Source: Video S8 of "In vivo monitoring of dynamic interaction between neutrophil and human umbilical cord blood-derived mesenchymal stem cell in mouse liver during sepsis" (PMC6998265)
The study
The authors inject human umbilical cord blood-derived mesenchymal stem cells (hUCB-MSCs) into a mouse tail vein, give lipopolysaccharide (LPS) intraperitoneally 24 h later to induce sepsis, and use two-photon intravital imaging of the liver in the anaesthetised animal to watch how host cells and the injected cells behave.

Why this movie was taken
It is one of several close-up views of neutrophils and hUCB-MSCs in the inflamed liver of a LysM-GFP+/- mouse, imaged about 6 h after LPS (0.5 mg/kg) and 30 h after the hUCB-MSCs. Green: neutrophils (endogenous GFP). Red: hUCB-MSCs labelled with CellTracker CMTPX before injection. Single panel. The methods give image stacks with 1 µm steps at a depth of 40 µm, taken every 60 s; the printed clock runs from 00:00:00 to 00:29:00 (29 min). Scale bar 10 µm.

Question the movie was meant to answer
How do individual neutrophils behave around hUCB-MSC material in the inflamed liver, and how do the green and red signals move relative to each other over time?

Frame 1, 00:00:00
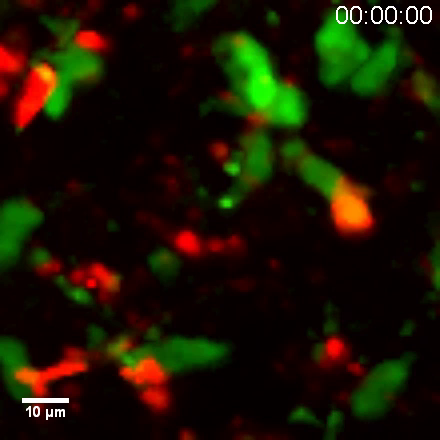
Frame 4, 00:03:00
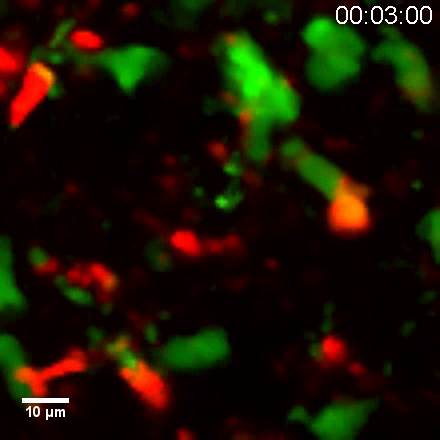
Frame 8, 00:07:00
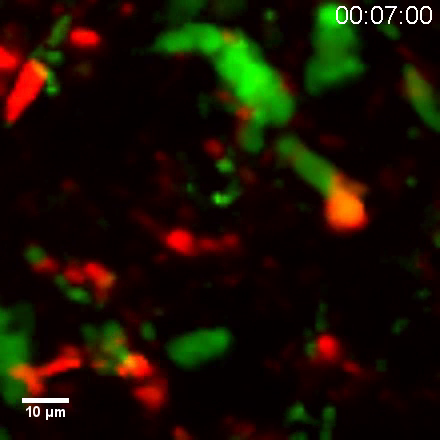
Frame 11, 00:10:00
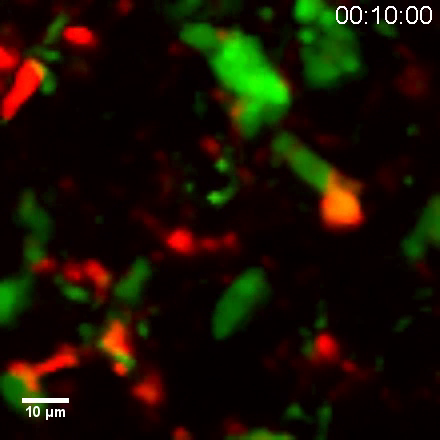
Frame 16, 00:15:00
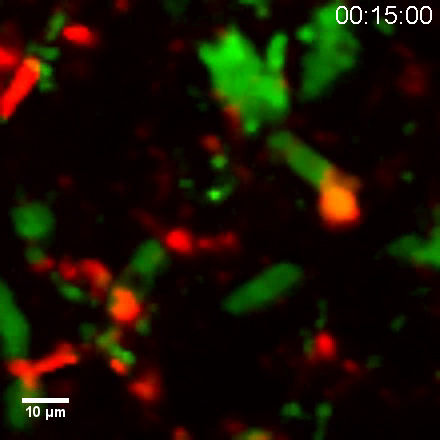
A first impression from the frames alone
A cargo-free neutrophil makes a round trip: it leaves the stem-cell clump, turns round and returns to the bead left there. Seen: the GFP-positive cell touching the lower clump at 0-5 min can be followed frame to frame as the later 'cargo-free' neutrophil. It moves out roughly 24 µm by 16 min, rounds up at 17 min, repolarises, and by 21 min is back almost exactly where it began. It then threads to the small bead and GFP sliver that the carrier left behind, overlaps the bead at 28 min, and at 29 min extends in roughly the direction the carrier took out of the clump. The outward trip takes most of 16 min; the return takes about 4 min. The turn comes just after the carrier has cleared the clump. The notes treat the departing and returning cell separately, so the revisit was missed. Inference: this could be renewed attraction to the site, queueing until a site is free, or simply reversal within one sinusoid. One cell cannot separate these.

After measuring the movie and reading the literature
A neutrophil crawls out and back again
One white blood cell in the inflamed liver crawled about 25 µm away from a stem-cell fragment and then back along nearly the same path, and 2 to 3 of 15 far-moving cells in a liver given no stem cells made similar trips, so the return alone does not show attraction to the fragment.

What could not be tested comes first. This movie has no labelled vessels and no depth, and it holds one event, so neither vessel confinement nor the cause of the return can be decided.

The round trip itself is real, in one cell. A GFP-positive neutrophil beside the lower CMTPX clump stays within about 6 µm of its start for 7 min, crawls up and right, stalls and slips back at 11-12 min, and reaches 24.7 µm at 16 min. It rounds up at 17 min, repolarises, and is 2.3 µm from its start at 21 min. Consecutive outlines overlap by at least 40% and no second cell competes at 5-21 min. Drift was removed and frozen frames dropped. The contrast of 16 min out and 4 min back is overstated: net departure took about 9 min, after loitering. The later overlap with the bead is seen only in projection, with a broken mask.

The inbound path lies within 1.7 µm of the outbound one, which suggests a confined route. Are stem cells needed for such trips? In the LPS-only movie, which has none, 3 of 15 far-moving neutrophils went at least 18 µm out and returned within 4 µm; one of them hugs the image edge, and 2 of 21 hold at a stricter threshold. So such trips occur without stem cells, though most far-moving cells there did not return and the trips were shorter (18-21 µm). Across the movies with stem cells the same rule accepts 1 of 16 tracks, this cell. The counts are small and the movies unmatched, so rates cannot be compared. Shuffling this cell's own steps gives a round trip in 29-50% of runs in a one-dimensional channel but only 5-10% in open space; without confinement the trip would be uncommon.

Attraction and queueing remain possible. The turn at 16-17 min coincides with the carrier leaving the clump, the return is brisk, and the cell ends over the bead. Against queueing, the cell had already slipped back at 11-12 min.

The passages of the source paper that I read do not mention the return, and Fig. 4c marks only the carrier. Back-and-forth crawling of elongated neutrophils is published for skin capillaries near bacteria, where it is called random. What is left as new is the setting. The most likely reading, at about 70%, is a spontaneous reversal. The safe conclusion is narrower: this one return cannot by itself be read as attraction to a stem-cell site.

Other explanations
Renewed attraction to the stem-cell site, without queueing (about 17%). For: steps of 4.6-6.4 µm/min at 18-21 min are as fast as or faster than most outward steps, and the cell then overlaps the bead. Against: outward steps at 8-9 min were similar (5.4, 4.6 µm/min); 2-3 round trips in S2 without stem cells; n = 1.
Return once the carrier has left, i.e. queueing (about 8%). For: the carrier clears the clump at about 13-18 min and the turn is at 16-17 min. Against: one coincidence; the cell had already slipped back about 2 µm by 12 min. Untestable here: it needs many departures.
Identity swap, projection or drift artefact (about 5%). For: single flattened panel, no depth. Against: continuous overlap, no competing outline at 5-21 min, stable area, drift far smaller than the 116 px excursion.

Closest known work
Nearest: PMC4192594 (passages read): neutrophils "elongated like sausages" crawl back and forth in a linear fashion in skin capillaries <10 µm near an S. aureus bead; the authors call it random. Same: elongated cell, out and back along one line. Differs: skin, local bacteria, a few hundred microns, not seen with sterile beads. Left as new: only the setting, one such trip beside a stem-cell fragment in LPS-treated liver.
PMC10503216 (passages read): on cultured endothelium under flow, half of long-crawling neutrophils go against flow and half with it. No reversal by one cell scored in the passages read.
PMC5770890 (passages read): LysM-eGFP liver tracked at 1 frame/min after ischaemia-reperfusion, with displacement and meandering; no out-and-back cell described in the passages read.
PMC3625565 (passages read): granulocytes repeatedly contact and swarm around infused human MSCs in marrow after LPS; no single-cell departure and return described in the passages read.
PMC6856356 and PMC9686117 (passages read): forward and reverse migration at wounds, on a larger scale.

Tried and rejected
Automated S9 hit rejected: the montage shows a cargo-bearing cell meeting another, so the centroid is ambiguous. First landmark drift mis-seeded; redone in a check. Return rates with and without stem cells: S3 gave 0 of 6 and 0 of 1 at >=18 µm, and 1 of 7 and 1 of 2 at >=15 µm (two thresholds), against 3 of 15 and 2 of 21, and 6 of 24 and 4 of 30, in S2; too few and too dim for a test. Drift in S2 came out as exactly zero by phase correlation, which may mean it was not resolved; landmarks in the S2 crops look still by eye. The tracker finds the target cell as positive control (21.1 µm out, back by 20 min). The random-walk runs use this cell's own steps and assumed reversal rates, so they show plausibility only.

